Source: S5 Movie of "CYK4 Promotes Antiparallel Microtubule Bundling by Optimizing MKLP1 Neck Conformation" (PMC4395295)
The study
Centralspindlin is a 2:2 complex of a kinesin-6 (ZEN-4 in C. elegans) and a non-motor subunit (CYK-4), needed for microtubule bundling in cytokinesis. The authors image purified proteins by high-speed AFM and use in vitro assays to ask how CYK-4 contributes.

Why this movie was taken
It shows a single complex of Z601 (ZEN-4 residues 1-601, without the C-terminal tail or fluorescent tag) with C120 (CYK-4 residues 1-120), C. elegans proteins made in bacteria, on mica in buffer with 25 mM KCl. No cells are present. It is to be compared with Z601 alone and other constructs. Left: height above the mica in an orange scale (brighter is higher). Right: the same image with the authors' domain assignment in pseudocolour: yellow, ZEN-4 motor domains; cyan, neck region; magenta, ZEN-4 coiled coil; red, CYK-4 coiled coil. Field 60 x 60 nm, 80 x 80 pixels, 100 ms per frame; clock 0.10 to 30.00 s. Scale bar 20 nm.

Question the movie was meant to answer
How are the parts of the ZEN-4/CYK-4 complex arranged, and how does the arrangement vary over time?

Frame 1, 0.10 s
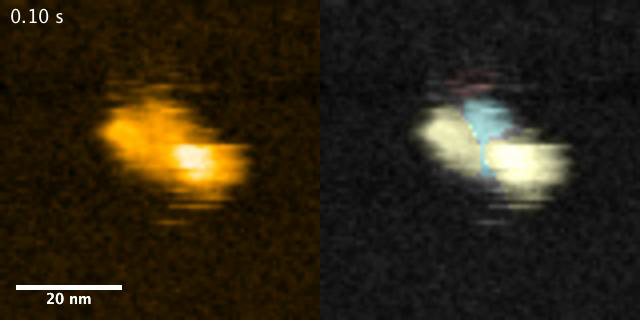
Centralspindlin pairs two ZEN-4 kinesin-6 subunits with two CYK-4 subunits, and in dividing cells it helps bundle the antiparallel microtubules of the central spindle. This truncated version keeps the ZEN-4 motor domains, the neck and part of the coiled coil that dimerises them, plus the N-terminal part of CYK-4. From other work, kinesin-6 has an unusually long neck between motor and coiled coil, and CYK-4 binds there (PMC7876049). CYK-4 could therefore set how far apart and how freely the motors sit. With no microtubule present, the movie tests the complex's own architecture and flexibility.

The complex starts with its motor domains apart: two globular masses lie roughly 15 nm centre to centre, joined by lower material that the authors assign to the neck, which also bulges to one side. One motor stands higher, perhaps because it rests on the mica in a different orientation or overlaps part of the neck. The CYK-4 coiled coil shows only as faint, broken streaks beyond the neck, and no ZEN-4 coiled coil is assigned. Because the tip scans line by line, these streaks and the abrupt edge of the higher motor suggest parts moving within 100 ms, so the coiled coils are probably swinging or weakly held on the mica.

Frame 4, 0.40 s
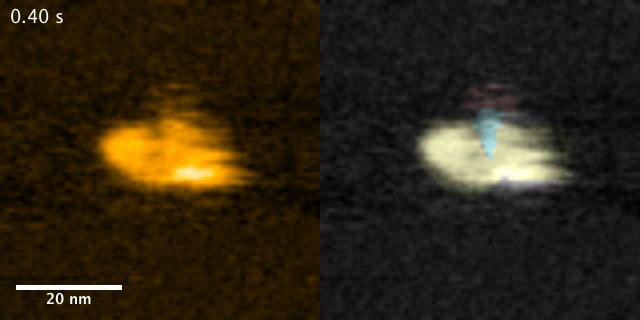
The complex flexes as a connected unit: the motor domains stay joined while their orientation and the projecting coiled coils change from frame to frame. The higher motor is the restless one, its outline breaking into scan-line streaks, so it is probably rocking on a flexible neck or weakly held by the mica. The other motor holds still until 0.30 s, then shifts about 3 nm by 0.40 s as the complex becomes more compact. The neck's bulge shrinks and much of the higher motor drops in height, perhaps because it settles onto the mica.

At 0.30 s the CYK-4 coiled coil reaches farther out from the neck, and a short strip assigned to the ZEN-4 coiled coil appears on the opposite side. This hints that the two coiled coils leave the neck in opposite directions, but the ZEN-4 strip is brief. Both are faint or lost by 0.40 s, probably through rapid swinging rather than dissociation. Thermal motion could explain all this, although the tip may nudge loose parts.

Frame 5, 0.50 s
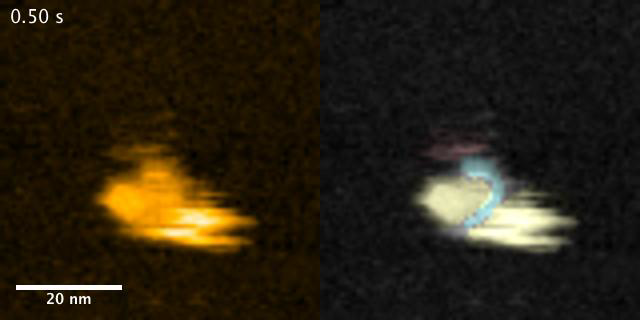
The whole complex slides about 9 nm across the mica within one frame while staying intact: both motors, the neck and the faint CYK-4 streak move the same way. This suggests the mica holds it only loosely, so it can diffuse or be nudged by the tip, although a sudden stage shift cannot be excluded without a fixed landmark.

The complex also changes shape. The neck, a short wedge before, is now assigned as an arc curving around the lower motor to the junction between the motors, so it probably bends or is simply better exposed. The other motor is high again over much of its area and is split into offset scan lines, so any settling onto the mica at 0.40 s was brief at most, and it is still rocking faster than the scan can follow. CYK-4 stays beside the neck but leans toward the lower motor, consistent with a flexibly attached coiled coil. The ZEN-4 coiled coil is still not clearly resolved.

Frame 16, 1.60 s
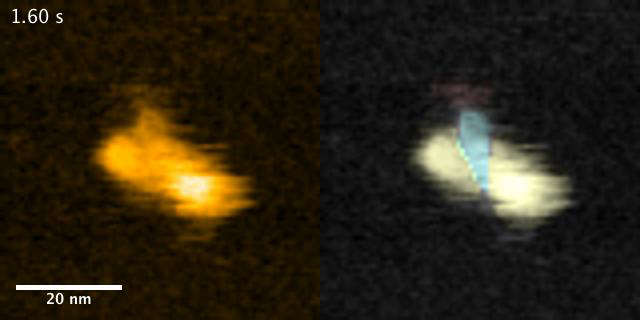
The complex pivots about its lower motor domain, swings over and then returns, as expected if that motor is the main contact with the mica. It stays within about 2 nm from 0.50 to 1.20 s, while the higher motor sweeps roughly 100° around it. The sweep is not one stroke: the motor is part-way over by 0.90 s, near its start again at 1.00 s, and fully over at 1.10 s. The motors part to about 17 nm at 0.70 s, close to about 10 nm by 1.10 s, then separate to about 14 nm as the swing reverses. The neck joint is therefore flexible, and the motors' spacing is not fixed.

The neck projects as a stalk from the junction between the motors and turns even farther, with CYK-4 staying at its outer end. This supports a stable neck–CYK-4 unit and makes dissociation less likely as the cause of the earlier fading. A trace of ZEN-4 coiled coil is assigned opposite CYK-4 at 1.50 s; otherwise it stays unresolved.

The reversals suggest thermal swinging rather than a power stroke, though the tip may contribute. After 1.20 s the anchor motor itself moves about 8 nm, so its hold is temporary.

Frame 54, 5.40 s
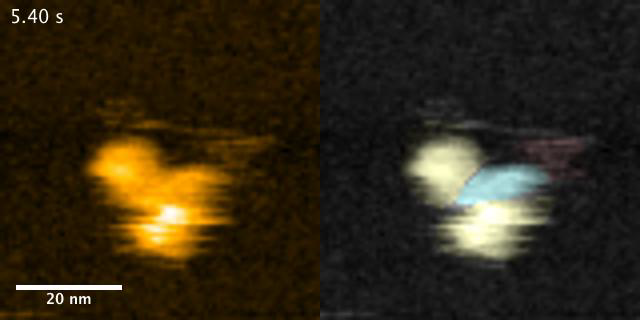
The complex settles into a steadier mode, pivoting on a held motor while the neck and CYK-4 swing. The lower motor has re-anchored and stays within about 2 nm throughout. The motors sit about 13–16 nm apart, so the earlier approach to about 10 nm now looks like a brief excursion.

The neck mostly stands nearly upright between the motors but repeatedly leans over the higher one and returns: at 2.20–2.30, 2.90, around 3.60 and 4.50 s it leans for only one to a few frames. From 4.90 s it stays over longer and is still there at 5.40 s. At 2.20 s the neck swings about 60° while the motor axis turns only about 10°, so the neck flexes at its junction with the motors. In the last lean the higher motor also turns about 30° around its partner, so part is whole-complex rotation.

CYK-4 keeps to the neck's outer end, and its faint streaks suggest it sweeps faster than the scan. ZEN-4 coiled coil is assigned in short bouts (1.80–1.90, 2.20, 3.70 and 5.00–5.20 s), each time roughly opposite CYK-4, which supports opposite exits. The repeated returns fit thermal motion, with possible tip influence.

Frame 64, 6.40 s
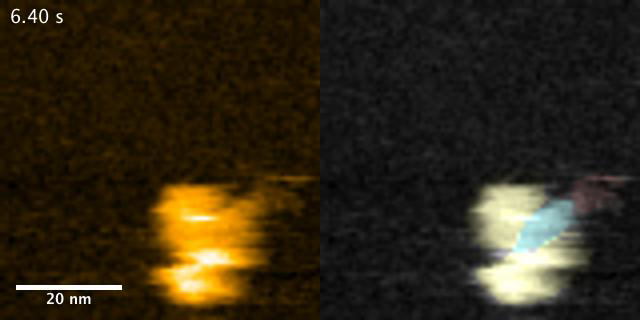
The complex loses its steady anchorage and starts to roam. The lower motor, held within about 2 nm until 5.40 s, moves about 6 nm by 5.90 s, then shifts roughly another 10 nm across the mica between 6.10 and 6.40 s, so its hold is again temporary.

Most of the motion is turning of the complex nearly as one body. The motor pair and the neck overshoot together by roughly 70–90° at 5.80 s and settle about 45° on by 5.90 s. From 6.10 to 6.40 s they swing back together, the motors by roughly 30–40° and the neck and CYK-4 by 50–65°, so the neck–motor junction bends only modestly. CYK-4 follows the neck's outer end both ways; its loss at 6.20 s and return argue against dissociation.

At 6.30 s ZEN-4 coiled coil is briefly assigned on the far side of the motors from CYK-4, again pointing to opposite exits. The motors repeatedly close from about 13 to 10 nm, so their earlier approach was not an isolated excursion. Thermal motion probably drives this, though tip pushing could help release the anchor.

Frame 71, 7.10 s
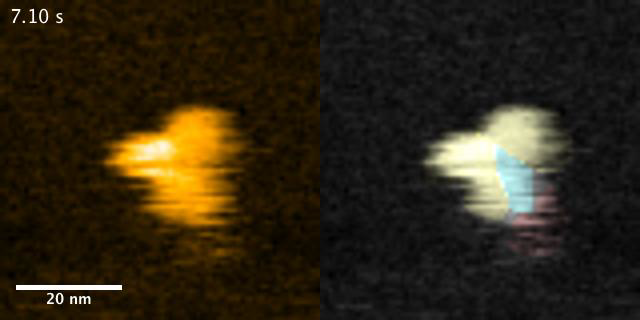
The complex briefly re-anchors on its lower motor, then turns and moves off again. That motor stays within about 3–4 nm from 6.50 to 6.90 s, then shifts roughly 6 nm and 8 nm in the next two frames. The higher motor swings about 45–50° around it between 6.70 and 6.90 s. The motors stay about 11–13 nm apart; the higher motor's streaked outline makes the last spacing uncertain.

The neck turns in the same direction and somewhat farther, ending folded alongside the higher motor, so whole-complex rotation is combined with some bending at the neck–motor junction. CYK-4, unassigned at 6.50 and 6.60 s, returns at the neck's outer end and follows it round, again favouring rapid motion over dissociation.

At 6.80 s the whole axis is briefly resolved: neck material crosses between the motors, with CYK-4 at one end and ZEN-4 coiled coil at the other. A faint detached spot on the ZEN-4 side at 6.90 s moves with the complex by 7.00 s, then disappears. It may be the ZEN-4 coiled-coil tip, but the authors leave it unassigned; a stray molecule or a stage shift could also explain it.

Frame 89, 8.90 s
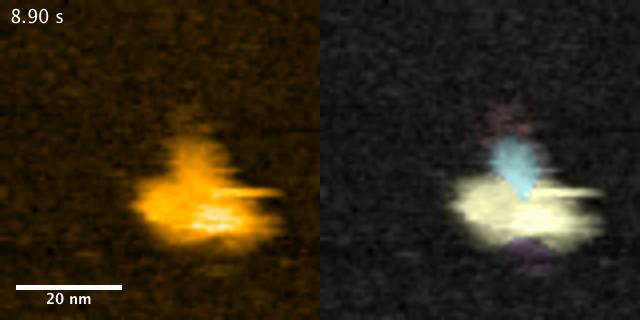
The complex first turns as a body, then settles into an arrangement with the two coiled coils on opposite sides of the motor pair. Between 7.30 and 7.60 s the motor axis and neck sweep the same way by roughly 170–195°, then settle back about 30–35° by 7.70 s, with the motors 12–14 nm apart, so little bending is needed.

ZEN-4 coiled coil is clearly assigned at 7.60 s and, from 7.80 s, in every frame but two (8.20 and 8.50 s), across the motor junction from CYK-4, with thin neck material between the motors. This strengthens the earlier hint of opposite exits, although the ZEN-4 signal stays small and faint.

From 8.20 to 8.30 s, within one frame, CYK-4 swings nearly 90° from over the lower motor to over the higher one, carrying the neck, while the motor axis turns less than 20° and ZEN-4 stays opposite. A similar brief lean occurs at 7.80 s. The CYK-4 side therefore flexes on its own, probably thermally. The lower motor holds within about 2 nm from 7.70 to 8.30 s, then shifts roughly 7 nm by 8.60 s. By 8.40 s the neck is again nearly upright.

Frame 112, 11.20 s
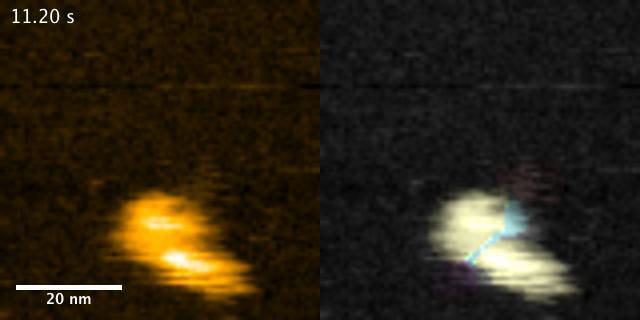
The complex resolves as a continuous axis with CYK-4 at one end, the neck passing between the motors, and ZEN-4 coiled coil at the other end. It first rests almost still, with the neck upright and the motors about 12–14 nm apart through 10.10 s. ZEN-4 coiled coil fades after 9.10 s and is then barely resolved.

From 10.30 s ZEN-4 coiled coil is assigned in every frame, opposite CYK-4, and the layout is clearest around 10.40–10.80 s. By 10.40 s the motor pair turns about 70° and the neck about 80° the same way; this is fully reversed by 10.70 s, with a partial rebound at 10.80 s. From there to 11.20 s both coiled coils turn roughly 60–85°, but the motor axis only about 40°. CYK-4 and ZEN-4 stay opposite throughout, so the neck probably links them as a fairly coherent unit, with the motors flexibly attached on either side.

The lower motor, after small shifts, moves about 6 nm by 11.20 s and now has a high patch too, perhaps from tilting. The back-and-forth turning still fits thermal motion, with possible tip influence.

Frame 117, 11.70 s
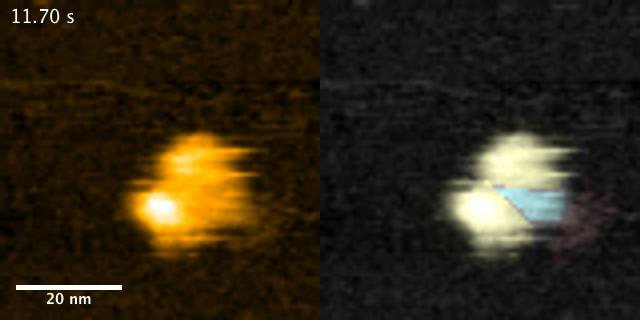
The complex makes another fast turn, then settles with the neck and CYK-4 projecting sideways from between its two motors. By 11.30 s the motor axis and the neck have each turned by roughly 90–110°. The higher motor remains distinguishable and the neck stays at about the same angle to the motor pair, so the simplest reading is rotation as one body within about one frame. Both turn partly back by 11.40 s, by roughly 35–40°, which fits thermal rotation on a weak mica contact.

From 11.40 to 11.60 s the motors stay 10–13 nm apart and the neck holds its direction within about 10°. One motor is streaked and probably rocking, then becomes a compact, high mass at 11.70 s as the motor pair turns about 30° and the neck about 20° with it. CYK-4, unassigned at 11.30 s, returns at the neck's outer end, again arguing against dissociation. ZEN-4 coiled coil is assigned only faintly at 11.50 s, opposite CYK-4, so the clear end-to-end layout of the previous second is only intermittently resolved.

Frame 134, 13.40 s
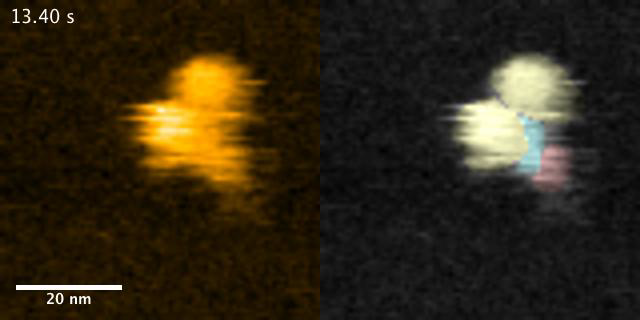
The complex keeps its overall shape while it rocks, then slips across the mica as a unit. Both motors shift several nanometres by 12.30 s and hold until 13.10 s. By 13.40 s they have moved roughly another 9–10 nm in the same direction, still about 12 nm apart, which suggests a weak contact that lets go and re-forms. Thermal diffusion, tip pushing or a stage shift could each move it this way.

The neck shifts from pointing sideways to lying closer along the higher motor, about 35° net, and much of this is already reached by 12.10 s. The motor axis meanwhile wavers by 15–25° either way with little net change, so some bending lies at the neck–motor junction. At 13.20 s the motors, neck and CYK-4 all swing about 30–60° farther the same way and return by 13.30 s, a brief turn of the whole complex. CYK-4 stays at the neck's outer end, reaching out at 12.30 s and becoming a compact, clearer patch at 13.40 s, perhaps because it briefly slows or rests on the mica.

At 13.10 s the neck again passes between the motors, with a trace of ZEN-4 coiled coil opposite CYK-4. The higher motor soon returns to streaking, so its compact form at 11.70 s was brief.

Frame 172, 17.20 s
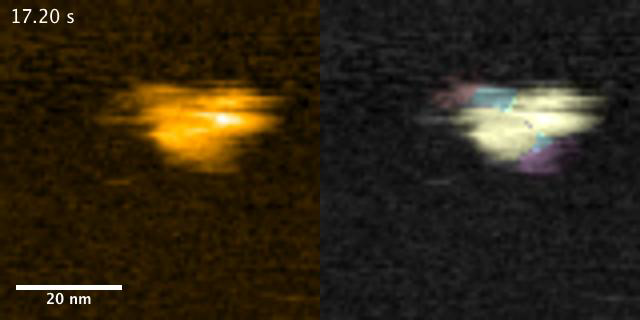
The complex keeps roaming and turning while its end-to-end layout comes back: CYK-4 at one end, ZEN-4 coiled coil at the other, and neck between the motors. It slides about 10 nm by 14.00 s, where the neck and CYK-4 jut out as a clear stalk. The motor pair turns about 40° in that step and the stalk much less, again showing a flexible joint between them; by 14.90 s both have turned a further 45–50° together.

ZEN-4 coiled coil shows briefly at 13.70 and 14.80 s, and from 15.30 s in more than half of the frames, each time roughly opposite CYK-4. From 15.30 to 15.70 s the higher motor sweeps about 100° around the lower one, which holds within 2–3 nm, while the coiled-coil axis turns only about 45–60°. The axis and the motor pair therefore move partly out of step.

The complex then slides about 13 nm by 15.90 s, returns a similar distance by 16.70 s, and moves out again by 17.20 s, with the motors about 10–14 nm apart and CYK-4 at the same end. At 17.20 s ZEN-4 coiled coil lies off the straight line from CYK-4, so the axis probably bends. Loose mica contact and thermal motion still fit, with tip or stage effects possible.

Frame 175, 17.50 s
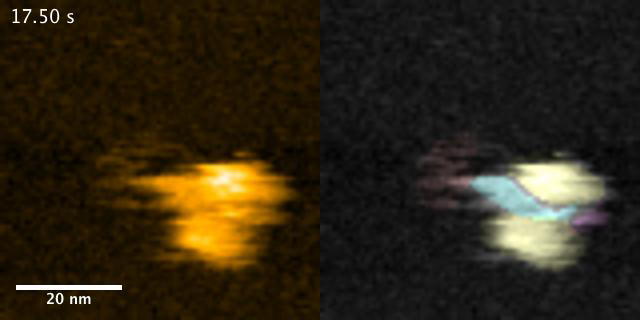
The complex opens up and then turns, with its coiled-coil axis and its motor pair rotating partly out of step. By 17.30 s it slides about 8 nm and the motors part from roughly 12 to 15 nm, with the neck and CYK-4 standing up between them and ZEN-4 coiled coil directly opposite. By 17.40 s CYK-4 swings about 70°, but the motor pair only about 20°; by 17.50 s the motors turn another 35–40° while CYK-4 turns only about 10°. This strengthens the idea that neck and coiled coils form one connected unit, with motors flexibly hung on either side.

The motors close again to about 12 nm, and at 17.50 s the neck bends between them, linking a blurred, mobile CYK-4 to a short ZEN-4 segment. From 17.30 s the lower motor travels much farther than the higher one, so the higher motor is probably now the looser complex's pivot. Thermal motion fits, with possible tip influence.

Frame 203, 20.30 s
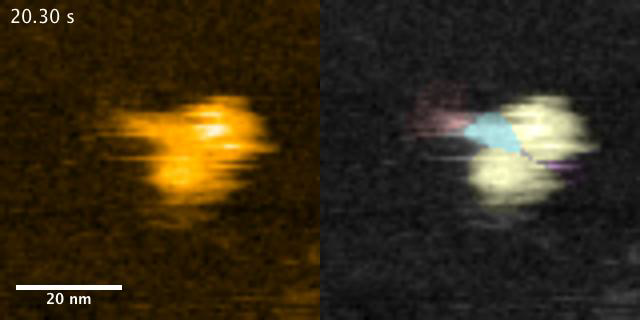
The complex keeps one layout through a long stretch of motion: the neck and coiled coils form a central axis with a motor on either side. CYK-4 stays at the same end, and ZEN-4 coiled coil is assigned opposite it in about two-thirds of the frames, strengthening the opposite-exits reading.

The whole complex swings over at 17.80 s: the motor pair turns about 50° and the neck and CYK-4 about 65° the same way, then both return by 18.00 s. The lower motor stays within about 3 nm from 17.60 to 17.90 s while the higher one travels about 10 nm around it, so the pivot has already switched. The complex then slides about 10 nm by 18.60 s and back at 18.80 s.

The motors and axis also scissor. From 18.90 to 19.40 s the motor pair turns about 35° one way while the coiled-coil axis turns about 15–20° the other, and the motors part from 10 to 14 nm before closing again. Such opposite rotation cannot come from a rigid body, so the motors must be flexibly attached to the axis. The lower motor holds within about 3 nm from 18.90 to 19.80 s; by 20.30 s the complex has slid about 9 nm intact. Thermal motion on loose contacts fits, with tip or stage effects possible.

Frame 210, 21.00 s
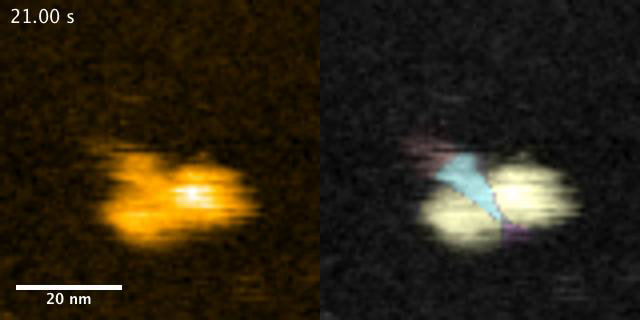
The motors scissor around a steadier coiled-coil axis, then the complex turns and slides more nearly as one body. By 20.40 s the motor pair turns about 35–40° one way. It then swings back, the lower motor travelling about 12 nm between 20.50 and 20.70 s while the higher one shifts less than half as far. The neck–CYK-4 axis meanwhile barely changes direction, so this again points to motors flexibly hung on the neck.

The neck is mostly hidden at 20.50 s, when the motors crowd to about 9–10 nm, and best exposed at 20.70 s, when they spread to about 14 nm. ZEN-4 coiled coil, unassigned at 20.40 and 20.50 s, then reappears opposite CYK-4, so its loss was probably masking or fast motion rather than unfolding.

From 20.80 to 21.00 s both motors slide about 7–10 nm while motors and axis turn together by about 15–20°. Thermal motion on loose mica contacts fits, with possible tip or stage effects.

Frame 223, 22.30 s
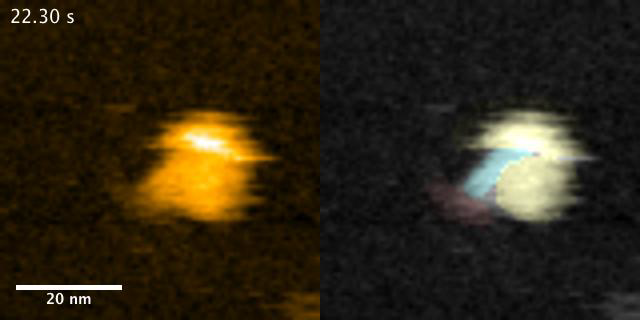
The complex turns by about 70° while keeping its layout. Between 21.00 and 22.30 s the motor pair and the neck–CYK-4 side rotate the same way by similar net amounts, though not always in step.

They turn together by about 30° by 21.20 s, then the complex springs open at 21.30 s: the motors part to about 15 nm, the neck turns back about 50–60° but the motor pair only about 25°, and ZEN-4 coiled coil stands opposite CYK-4. Between 21.40 and 21.70 s motors and neck turn together by roughly 60–70°; in the middle of this, at 21.50 s, one motor, the neck and CYK-4 dissolve into unassigned streaks, probably because they move faster than the scan. The motors open again to about 14 nm at 21.90 s, exposing a curved neck between CYK-4 and ZEN-4 coiled coil. The higher motor swings about 10 nm out and most of the way back while the lower one shifts less, so the lower motor is probably the temporary pivot.

By 22.30 s the motors crowd to about 10 nm and ZEN-4 is unassigned, perhaps masked. CYK-4 is unassigned at 21.40 s, where a thin streak leaves the neck, probably the same coiled coil moving fast. The reversals fit thermal motion, with possible tip influence.

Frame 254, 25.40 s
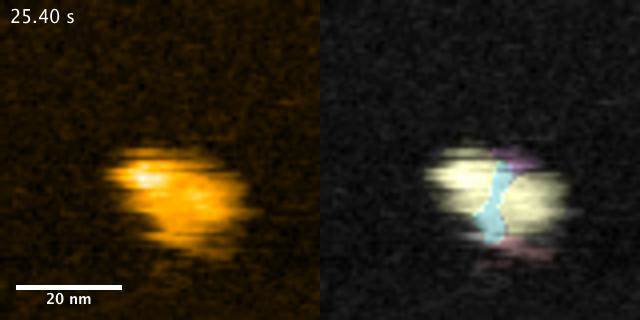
The complex rocks back and forth nearly as one body, then makes a larger turn that opens it into its end-to-end layout. The motor pair turns about 45° by 22.80 s, wavers, and returns by 24.80–24.90 s. It then turns the first way again, by about 80° at 25.10 s, mostly back at 25.20–25.30 s, and about 60° at 25.40 s. The neck and CYK-4 follow in the same direction each time, by roughly 35–45° in the early swings and 60–85° in the last. The neck–motor joints, although flexible, can thus stay fairly coherent for seconds.

In the final turn the higher motor sweeps about 13 nm while the lower one ends within 1–2 nm of where it began, so the lower motor is probably the pivot again. From 24.40 to 24.90 s both motors shift by several nanometres, so no single anchor is clear.

The motors stay about 10–12 nm apart for most of this time and open to 13–14 nm at 25.10 and 25.40 s. ZEN-4 coiled coil is assigned opposite CYK-4 at 23.10 s and in about half of the frames from 23.70 s, often while the motors are still only 11–12 nm apart. Its absences therefore probably reflect motion as well as masking by crowded motors. Thermal motion fits, with possible tip influence.

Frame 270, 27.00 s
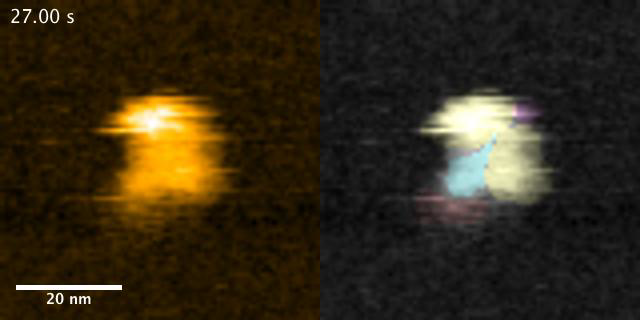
The complex swings its neck and CYK-4 from the lower motor's side toward the higher motor, then slides as a unit. The motor pair first turns on about another 25° by 25.70 s. From there to 26.70 s it reverses by roughly 45° and the CYK-4-to-ZEN-4 axis turns about 60° in the same direction, so body rotation combines with modest bending at the neck–motor joints. At 26.20 and 26.70 s the neck and CYK-4 stand out as a stalk between separate motors.

The higher motor holds within about 3 nm until 26.20 s while the lower one rocks about 5 nm out and back, so the pivot has switched again. Both then shift, including roughly 13 nm between 26.80 and 27.00 s, as the spacing falls from about 14 to 12 nm.

ZEN-4 coiled coil stays opposite CYK-4 in most frames and is lost briefly at 25.80, 26.40–26.50 and 26.80–26.90 s. A long streak beside it at 25.90 s is unassigned and seems too long for this short segment. Thermal motion fits, with possible tip or stage effects.

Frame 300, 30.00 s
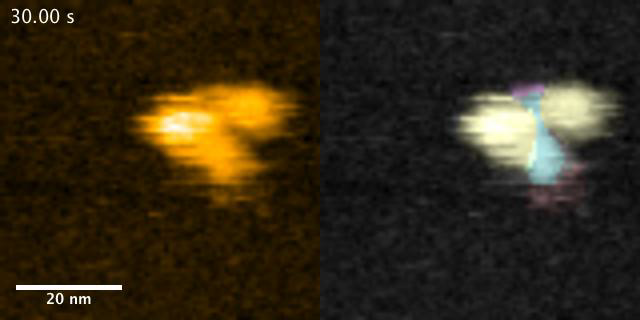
The complex makes one large turn, rocks on one motor, then opens into its end-to-end layout. By 27.50 s the motor pair and the CYK-4-to-ZEN-4 axis rotate the same way by roughly 110–120°, so they turn nearly as one body if the higher motor is followed correctly. The lower motor then shifts only about 1–3 nm between samples until 29.50 s while the streaked higher motor rocks beside it. At 28.50 s neck and CYK-4 are essentially unassigned, but both return by 29.00 s, again favouring motion or masking over dissociation.

By 30.00 s the motors turn about 60° and the axis about 40°, parting from 10–11 to 15 nm and exposing neck between CYK-4 and ZEN-4 coiled coil.

Overall, the movie supports coiled coils leaving a central neck in opposite directions, with motors flexibly attached on either side. Thermal motion with possible tip influence fits; CYK-4's own contribution needs comparison with Z601 alone.

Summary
Centralspindlin pairs two ZEN-4 kinesin-6 subunits with two CYK-4 subunits and, from other work, helps bundle microtubules in cytokinesis. Here one truncated complex, with no microtubule, stays connected for 30 s while flexing, turning and sliding on mica. Its motors start about 15 nm apart (0.10 s), then repeatedly close to 9–11 nm and reopen, mostly staying at 11–14 nm. From 1.60 to 5.40 s it pivots on one motor while the neck repeatedly leans over and returns; it then roams, re-anchoring on either motor. CYK-4 stays at the neck's outer end and returns after each fading, so dissociation is unlikely. ZEN-4 coiled coil is assigned in only about a third of frames, in short bouts from 0.30 s on, but then nearly always opposite CYK-4. Motors and coiled-coil axis mostly turn together and sometimes scissor, as at 15.30–15.70, 17.30–17.50 and 18.90–19.40 s. The complex ends open, with motors about 14–15 nm apart. Reversing movements suggest thermal motion on weak contacts, with possible tip influence.

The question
The movie answers it for this molecule: the layout is clear and nearly constant. The neck lies between two motors, with CYK-4 and ZEN-4 coiled coils leaving it in opposite directions, typically about 165° apart; 10.50, 17.30, 21.00 and 30.00 s show this well. Whenever the motors can be told apart, CYK-4 stays on the same side of the line joining them, usually at 65–135° to it. The arrangement varies through neck bending and scissoring within that range and motor spacing of about 9–17 nm, while the complex as a whole turns and slides. In the companion movie of Z601 alone the motors range more widely (mostly 9–19 nm, median 14–15 nm, against 10–15 nm and 12–13 nm here), and the ZEN-4 coiled coil often leaves on the same side as the visible neck. This fits the view from other work that CYK-4 restricts the motors' configuration (PMC7876049). Domain identities rest on the authors' assignment, fast parts blur within a scan, and each movie shows one molecule on a surface.

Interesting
First, one motor is clearly higher in about nine frames in ten, although both have the same sequence; in the Z601-alone movie this holds in only about four in ten. CYK-4 or the neck may hold the motors in different orientations, or this molecule may simply have landed tilted. I am confident of the height difference, but not of its cause; imaging many molecules on different surfaces, with one motor tagged, would test it.

Second, the motors scissor around a more coherent neck–coiled-coil axis, yet never swap sides of it. The joints thus flex within limits, which could let the motors adapt to different microtubules while discouraging both from binding the same one. The limits are measured here, but the function is a guess; crosslinking or shortening the neck, then measuring motor spacing by single-molecule FRET and bundling, would test it.

Third, ZEN-4 coiled coil is assigned slightly more often when the motors spread, but the average spacing differs by less than 1 nm and it also shows with motors 11–12 nm apart. Masking is therefore only part of the story, and fast motion probably matters too; tagging the coiled coil and varying scan speed could separate them.

